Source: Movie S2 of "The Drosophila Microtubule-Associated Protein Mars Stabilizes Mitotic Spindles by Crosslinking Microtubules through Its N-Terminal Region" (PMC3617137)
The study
The authors ask how Mars, a protein needed for early Drosophila development, acts on the mitotic spindle. They test the N-terminal and C-terminal halves of the protein separately, with purified proteins in vitro and with GFP-tagged transgenes expressed in embryos.

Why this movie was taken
It is part of the overexpression experiments. A living Drosophila embryo at the syncytial blastoderm stage, when nuclei divide in a shared cytoplasm, overexpresses GFP-N-Mars (the N-terminal half, about amino acids 1-430, tagged with GFP), driven by maternally provided GAL4. Green is GFP-N-Mars itself; earlier work showed that this half is enough to bring Mars to mitotic spindles. There is no separate marker for DNA, tubulin or centrosomes. Single panel, 41 frames; the frame interval is not stated, and there is no clock or scale bar in the frames shown.

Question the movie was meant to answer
How do mitotic spindles look and behave over time in a living embryo with excess GFP-N-Mars?

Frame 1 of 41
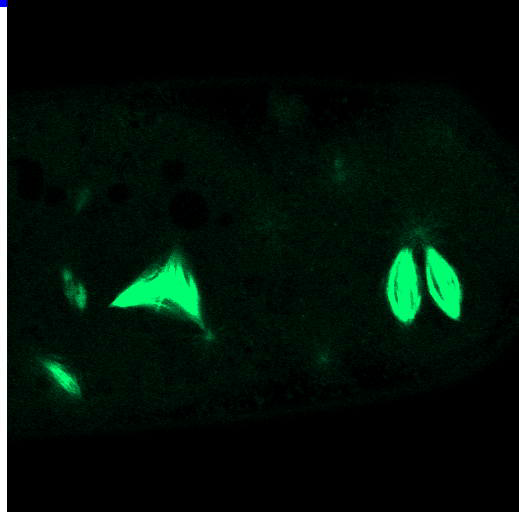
An early Drosophila embryo divides its nuclei in one shared cytoplasm, normally in rapid, nearly synchronous cycles. At each mitosis, every nucleus builds its own spindle from microtubules focused at two poles, each normally anchored by a centrosome, with asters helping to keep neighbours apart. Mars, a relative of the vertebrate spindle protein HURP, binds these microtubules. Here its N-terminal half is present in excess, testing whether that half alone changes how spindles are built, kept separate and taken apart.

The spindle apparatus is assembled but already abnormal. GFP-N-Mars is concentrated on dense microtubule arrays over a dim cytoplasm, so much of the visible protein is microtubule-bound. Near one end of the embryo, two fusiform spindles lie side by side and converge on one faint aster, as if sharing a pole. Further in, a large three-cornered array suggests a multipolar spindle or neighbouring spindles that have fused; one corner tapers to a small separate focus, probably a loosely attached centrosome. Other faint foci lie away from any spindle in this plane and could be free centrosomes or poles of out-of-focus spindles. Dark slits inside the paired spindles may be chromosomes or gaps between bundles. Without a DNA marker, the mitotic stage remains uncertain.

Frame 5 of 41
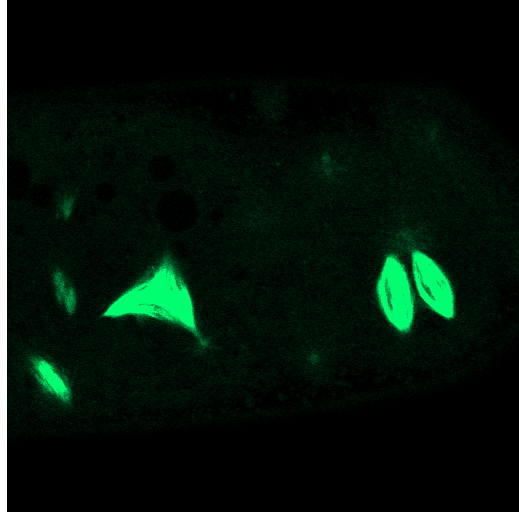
The abnormal spindles hold together without visibly progressing through mitosis. The paired spindles keep nearly the same length and convergence while tilting slightly together, with no elongation or cleared midzone to suggest anaphase. Microtubules probably keep turning over inside these stable outlines, although GFP-N-Mars cannot show that directly. The three-cornered array also keeps its shape, so it is not a brief collision of spindles. Fine bundles along its concave side rearrange, and the gap there narrows, perhaps because microtubules are being cross-linked into the main mass.

The small focus stays tethered to its corner as the array drifts with the surrounding cytoplasm, supporting a physical link. The aster near the paired spindles remains separated from their tapered ends, so a loosely associated centrosome is as plausible as a truly shared pole. A spindle deeper along the embryo becomes broader and brighter, from microtubule and GFP-N-Mars accumulation or simply from moving into focus.

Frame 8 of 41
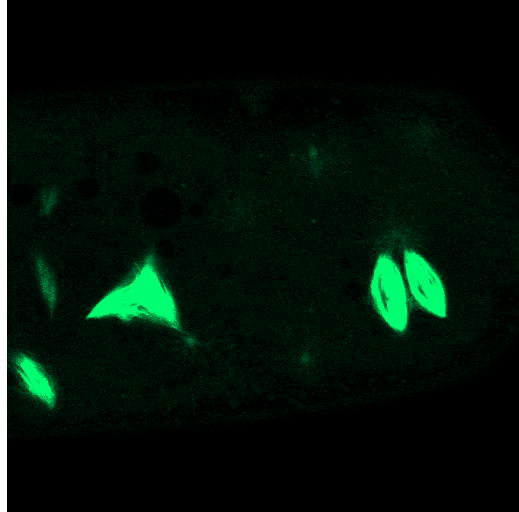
The spindles still show no anaphase-like lengthening or splitting, while their bundles and pole attachments slowly rearrange. The three-cornered array fills in along its concave side: a ragged bulge of microtubules builds there and the internal slit shrinks to a crumpled remnant. This strengthens the idea that loose bundles are being drawn into the main mass, probably by cross-linking, although new microtubule growth would look similar.

The small focus at its corner now shows fine radiating fibres and hangs on a thinner neck. That favours a centrosome with a weak aster, poorly held by the spindle pole. Fine fibres also show in the aster near the paired spindles, which still sits beyond their tips.

The two paired spindles edge closer until their flanks nearly touch, while their outlines stay distinct. Cytoplasm deeper in the embryo, with its spindles and droplets, drifts farther than the pair does, so flow carries the array away from them rather than spindle forces pushing it.

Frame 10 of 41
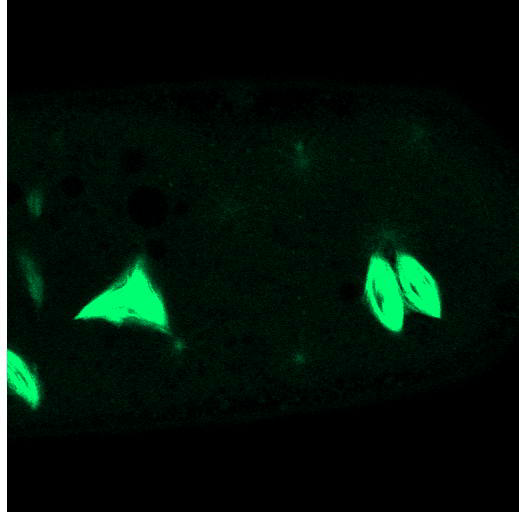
The spindles remain in a stable, pre-anaphase-like state while neighbours come into closer contact. The paired spindles now meet along part of their facing flanks, yet a thin dark seam still separates them. They have therefore come together without merging into one array. Excess GFP-N-Mars could help cross-link microtubules where they touch, but weak astral spacing or cytoplasmic flow could also press them together. Faint fibres now seem to run from the two tips towards the aster between them, slightly favouring a shared centrosome, though the aster still sits beyond the tips.

In the three-cornered array, the internal slit shrinks to a small hole while the corners hold their arrangement, consistent with further bundling. Its small focus keeps pace with it on a faint neck, so the attachment is weak but lasting. Droplets and deeper spindles keep drifting inward faster than the pair, which points to continuing cytoplasmic flow rather than spindle-driven movement.

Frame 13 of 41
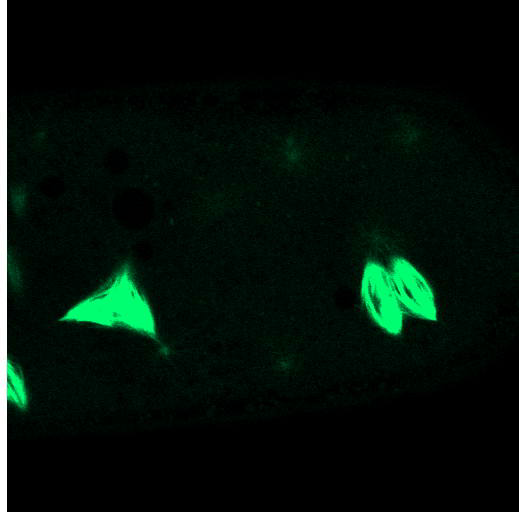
The paired spindles now begin to join. The seam between them narrows steadily until, in the middle of their facing flanks, microtubule bundles carrying GFP-N-Mars bridge it, while their far ends stay splayed apart. This goes beyond the side-by-side contact seen earlier and suggests that excess GFP-N-Mars helps bundle microtubules of neighbouring spindles, although overlap within the optical section could look similar. More dark slits show inside both spindles at this frame, but cytoplasm and aster dim at the same moment, the cytoplasm by about a fifth, so bundles hidden in saturated signal are probably being unmasked rather than regrouping. Neither spindle lengthens, so there is still no sign of anaphase.

The three-cornered array's last central hole shrinks and its concave edge straightens before this dimming, consistent with continued filling-in. The narrow slits near its upper corner stand out more as the signal drops, so they are weaker evidence of internal rearrangement. Its small focus stays tethered by a thin strand as both drift inward, strengthening the case for a weakly held centrosome.

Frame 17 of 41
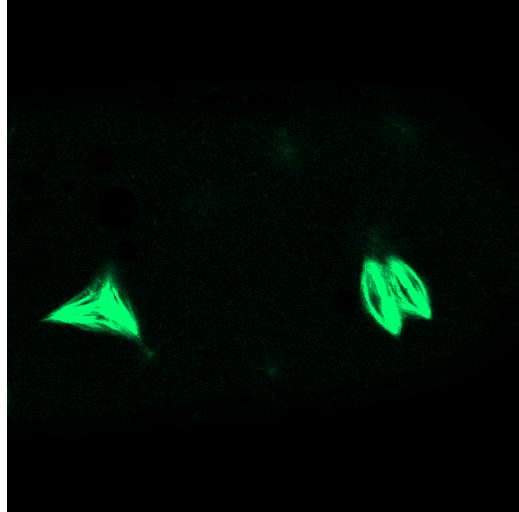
The three-cornered array now resolves into distinct thick bundles without coming apart. GFP-N-Mars marks cables that converge on each corner, with dark slits between them, while the two corners at the ends of its long side keep their spacing. The whole field, cytoplasm included, dims in a step to about half over frames 13-15 and then stays level, which points to lower detection settings rather than bleaching and unmasks bundles previously lost in saturated signal. The slits nevertheless keep spreading after the brightness levels off, so microtubules may also be sorting into cross-linked cables or thinning between them, although a small focus shift at the blurring upper corner could contribute. Saturation may also have exaggerated the earlier filling-in.

The paired spindles draw closer as their free ends swing together, and bundles still bridge their middle. Each keeps its length and its own tips, so they are joined but not fused into one spindle, and neither shows anaphase-like elongation. The faint aster remains beyond their tips.

The small focus stays tethered while the array drifts inward about as far as nearby droplets, again favouring a weakly held centrosome carried by cytoplasmic flow.

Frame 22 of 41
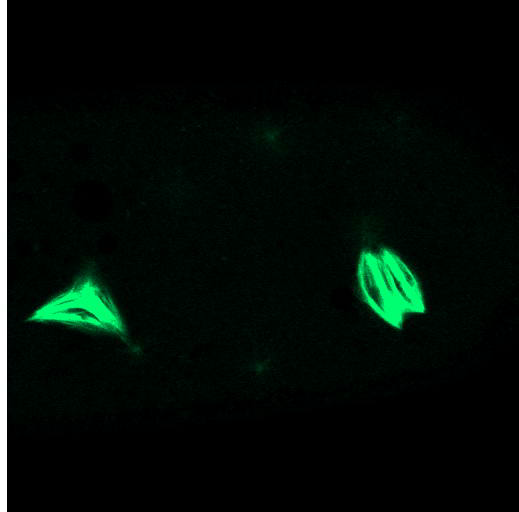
The paired spindles are now zipping together along their sides. The seam between their lower halves fills with GFP-N-Mars-coated bundles, the notch between their far tips becomes shallower, and both pairs of tips move closer. Each spindle keeps its length, so this is lateral merging without anaphase-like elongation, and it has gone beyond the "joined but not fused" state I described earlier. Cross-linking by excess GFP-N-Mars could spread the contact, although motors or weak astral spacing could also contribute. The aster still sits beyond the near tips.

The three-cornered array opens an arched gap that separates a thin bundle along its long side from the main mass, while its upper corner sinks slightly. Its microtubules are still rearranging, though tilt through the focal plane could look similar. Its small focus stays tethered at the same distance.

Two other foci show fine radiating fibres with no spindle attached in this plane, strengthening the case for free centrosomes.

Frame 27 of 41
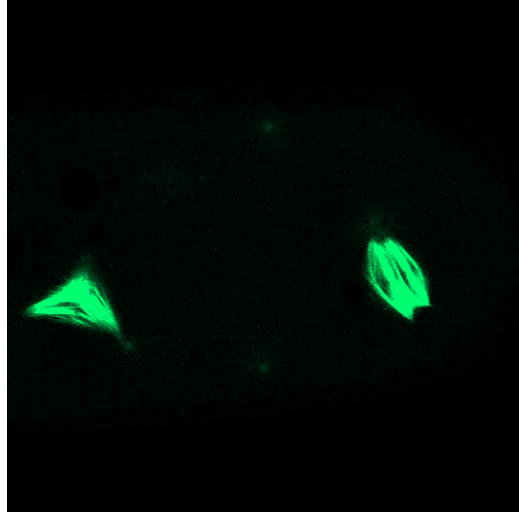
The paired spindles continue to zip together, now from both ends. The notch between their far tips narrows gradually, the near tips draw closer, and GFP-N-Mars-coated bundles fill more of the lower seam. Narrow slits persist higher up, so the merger is incomplete, and with no clear lengthening or midzone there is still no sign of anaphase. Cross-linking by excess GFP-N-Mars could hold each new contact and promote the next, though motors pulling the poles together would look similar. The aster travels with the pair, and its fine fibres reach towards both near tips, strengthening the case for a shared but poorly attached centrosome.

In the three-cornered array, strands now cross the arched gap and divide it into narrow slits, so the thin bundle did not split away for good. The three corners and the tethered focus keep their arrangement, meaning bundles are reorganised within a stable frame. The unattached foci retain weak asters without building spindles in this plane.

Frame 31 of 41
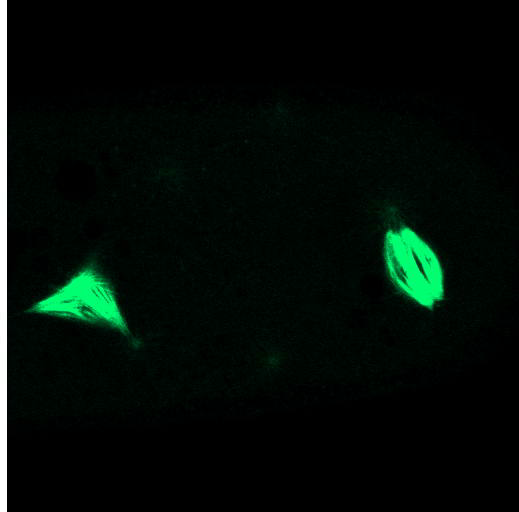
The paired spindles are closing into a single spindle-like body, now mainly from their far end. Their far tips swing together and the notch shrinks steadily to a small nick, so two splayed ends become nearly one blunt pole. The near tips hold their spacing, so zipping has slowed there. In the middle, one enclosed slit widens and sharpens while smaller gaps beside it fill with GFP-N-Mars-coated bundles. Bundles may be bowing around trapped chromosomes or simply leaving a gap, which cannot be settled without a DNA marker. Overall length is unchanged, so the array fuses without anaphase-like elongation.

The aster becomes a clearer focus with fibres reaching both near tips, but does not settle onto them, supporting a shared, poorly attached centrosome. The pair moves toward the embryo's end together with a neighbouring droplet, so cytoplasmic flow carries it.

The three-cornered array keeps its frame and tethered focus as its lower slits partly fill and fine slits open along another flank. One unattached focus fades, perhaps leaving the focal plane.

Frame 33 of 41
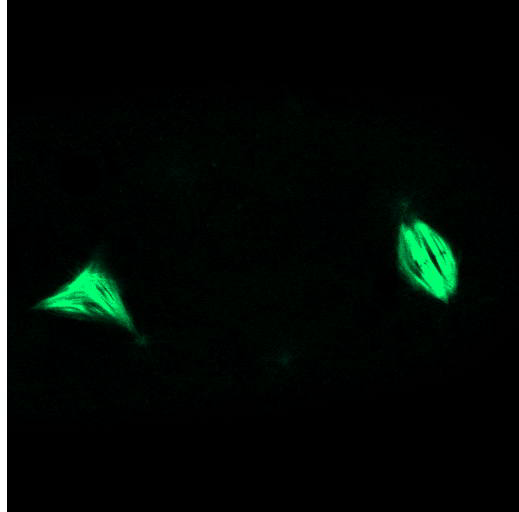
The two spindles have nearly finished sharing one far pole. The last nick between their far tips shrinks to a slight step, leaving one tapered end where microtubules from both spindles converge, while the near tips remain separate at the same spacing. Overall length hardly changes, so the pair is still fusing without anaphase-like elongation. The central slit looks longer and finer bundles appear in both halves, so convergence at the far pole has not made the interior uniform. The whole field, cytoplasm and foci included, drops to about half its brightness over frames 32-33, too abruptly for bleaching, so lower detection settings are probably exposing existing gaps rather than microtubules being lost.

The aster keeps its place just beyond the near tips as the pair moves, so it remains linked but unseated. The three-cornered array keeps its corners and tethered focus. It drifts toward the embryo's end, as do the pair and a free focus, though the pair moves farther. The earlier inward drift has therefore reversed, which fits shifting cytoplasmic flow better than spindle-driven movement.

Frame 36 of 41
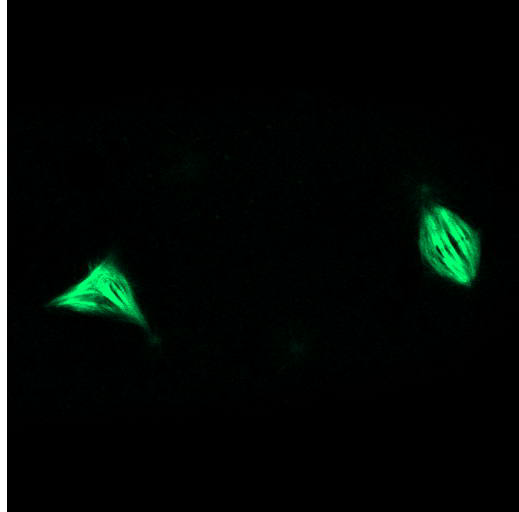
The two spindles remain joined at one end only. The far end now tapers to a single pole, with the slight step almost gone, while the near tips keep the spacing they have held since zipping stalled there, with a clear notch between them. Below the notch a dim gap still runs down between the two bundles that end at these tips, so the spindles share the far pole while their near halves stay distinct. Cross-linking by excess GFP-N-Mars, motors focusing the far tips, or both could hold that pole together; at the near end, fibres running to the aster may keep the tips from closing. The pair becomes slightly shorter and broader, the opposite of anaphase-like elongation, although a small tilt could look the same.

The aster keeps its distance from the near tips as everything drifts toward the embryo's end, so merging has not seated this probable centrosome. The three-cornered array holds its corners and tethered focus. Slits sharpen along its inner flank, and shorter ones show inside the pair, but the whole field dims again abruptly at frame 35, so part of this is existing gaps becoming visible.

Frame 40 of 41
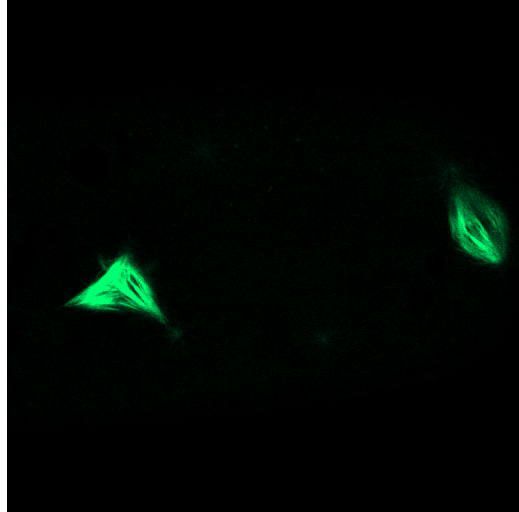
The two spindles keep two separate near tips for as long as both stay in focus, and still there is no anaphase. At frame 38 the tips lie as far apart as before, with a dim gap between them and fibres from both reaching toward the aster. Over frames 38-40 the spindle facing the embryo's end loses much of its GFP-N-Mars signal, first toward its near end, while bundles around an oval gap in its partner stay bright. The single tapered outline left at frame 40 therefore comes from one spindle fading, not from the near tips fusing. Its microtubules could be disassembling, but the pair is drifting toward the embryo's end and the fading sweeps across from one side, so tilting out of focus is more likely. The aster stays just beyond the near tips, so the probable centrosome remains linked but unseated.

In the three-cornered array, lower slits fill, inner-flank slits widen and short fibres project farther beside its upper corner, while its three corners and tethered focus persist. Its multipolar frame therefore remains stable as bundles rearrange. The array looks brighter at frame 40 mainly because the whole field brightens there, which makes the fading of the paired spindle more striking.

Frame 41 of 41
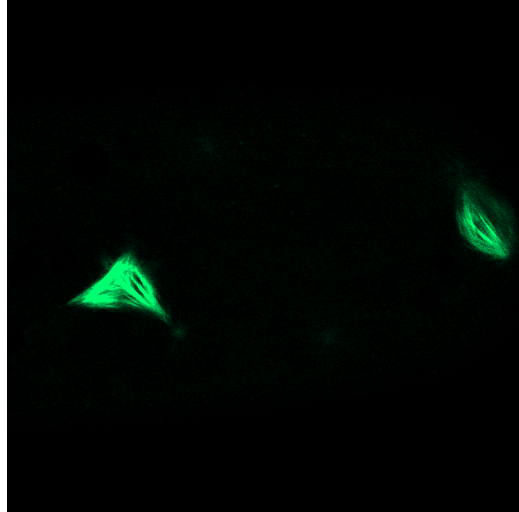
The paired spindles end the movie without entering anaphase: what remains in focus does not lengthen, and no midzone clears. GFP-N-Mars fades further along the spindle facing the embryo's end, while bundles around the oval gap in its partner stay sharp. The aster and a free focus blur at the same time as everything drifts toward that end, the pair farthest. One side tilting out of the focal plane explains this better than microtubule disassembly. With that spindle fading, the movie cannot show what finally happens at the near end, where the two tips were still separate when last in focus. Fusion is therefore shown along the flanks and at the far pole only.

The three-cornered array stays bright with its corners, inner-flank slits and tethered focus, although the short fibres beside its upper corner fade. Overall, spindles with excess GFP-N-Mars persist and merge laterally while their probable centrosomes stay poorly attached. This fits excessive microtubule cross-linking, but without a DNA marker or a control in the same film, cause and mitotic arrest remain unproven here.

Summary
In the syncytial embryo, spindles share one cytoplasm, so their microtubules can meet if spacing fails. GFP-N-Mars coats these microtubules densely. The interval is unstated, so times are frame numbers.

At frame 1, two neighbouring spindles converge toward one faint aster, while a larger array already has three corners and a small tethered focus. The pair's flanks touch by frame 10 and are bridged by bundles by frame 13. By frame 22 they are zipping together, and the far tips nearly share one pole by frame 33. The near tips draw closer until about frame 27, then hold their spacing and are still separate at frame 38. One spindle then fades, probably by tilting out of focus, so the single outline at frames 40-41 is not near-end fusion. Neither spindle shows anaphase-like elongation.

The three-cornered array keeps its corners while its internal bundles rearrange. The aster and tethered focus, probably centrosomes, stay linked but unseated. Drift inward and then back toward the embryo's end fits cytoplasmic flow. Field-wide brightness drops in steps at frames 13-15, 32-33 and 35 and rises at frame 40, probably from changed imaging settings, so changes at those frames are weaker evidence. Cross-linking by excess N-Mars probably promotes merging, but motors or weak astral spacing could contribute.

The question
The movie answers this partly. With excess GFP-N-Mars, spindles are dense and persistent, and some are multipolar or poorly attached to their probable centrosomes (frames 1 and 10). Two neighbours first touch, then merge along their flanks and at their far pole over frames 10-33, without fusing at the near end while it can be followed. None of the spindles followed visibly enters anaphase or disassembles, though those deeper in the embryo drift out of view by frame 17.

The study's companion movie of GFP-N-Mars localization (Movie S1) shows spindles that stay apart, lengthen, clear a midzone and give paired daughter nuclei, so this reporter can reveal anaphase. Its interval is also unstated, so durations cannot be compared. Fusion through the full depth is not shown, and the origin of the three-cornered array was not filmed. Fused spindles and detached centrosomes also arise when Polo kinase is inhibited (PMC3154958), so the defects are not a specific signature. Without a time scale, or DNA and centrosome markers, the movie cannot establish mitotic arrest, centrosome identity or that N-Mars causes these defects.

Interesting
1. The pair's far tips nearly share a pole by frame 33 with no aster visible there, while the near tips, beside the aster, stay apart to frame 38. Pole merging may not require a centrosome, and fibres from the aster might even hold tips apart. I am fairly sure of the sequence, less of the mechanism. Label centrosomes and tubulin in 3D, then inhibit Ncd or dynein acutely to test motor-driven focusing.

2. The three-cornered array keeps its frame while slits open and fill (frames 17-31, at constant brightness). Its poles may be stable while bundles turn over or slide. Persistence is clear; rearrangement is moderately certain because saturation and tilt still affect slits. Use photoactivated tubulin to measure flux and turnover, and FRAP of GFP-N-Mars to measure its exchange.

3. Some foci have weak asters but no spindle in this plane (frames 10 and 22). They could be free centrosomes, which in other embryos detach from spindles or nuclei or duplicate independently (PMC3154958). Endogenous Mars was reported absent from centrosomes and astral microtubules at metaphase and anaphase (PMC2705347), so excess protein may be what labels them here. Confidence is low. Image centrosome, histone and cyclin B markers through depth, beginning before the defects arise, in controls and overexpressing embryos.

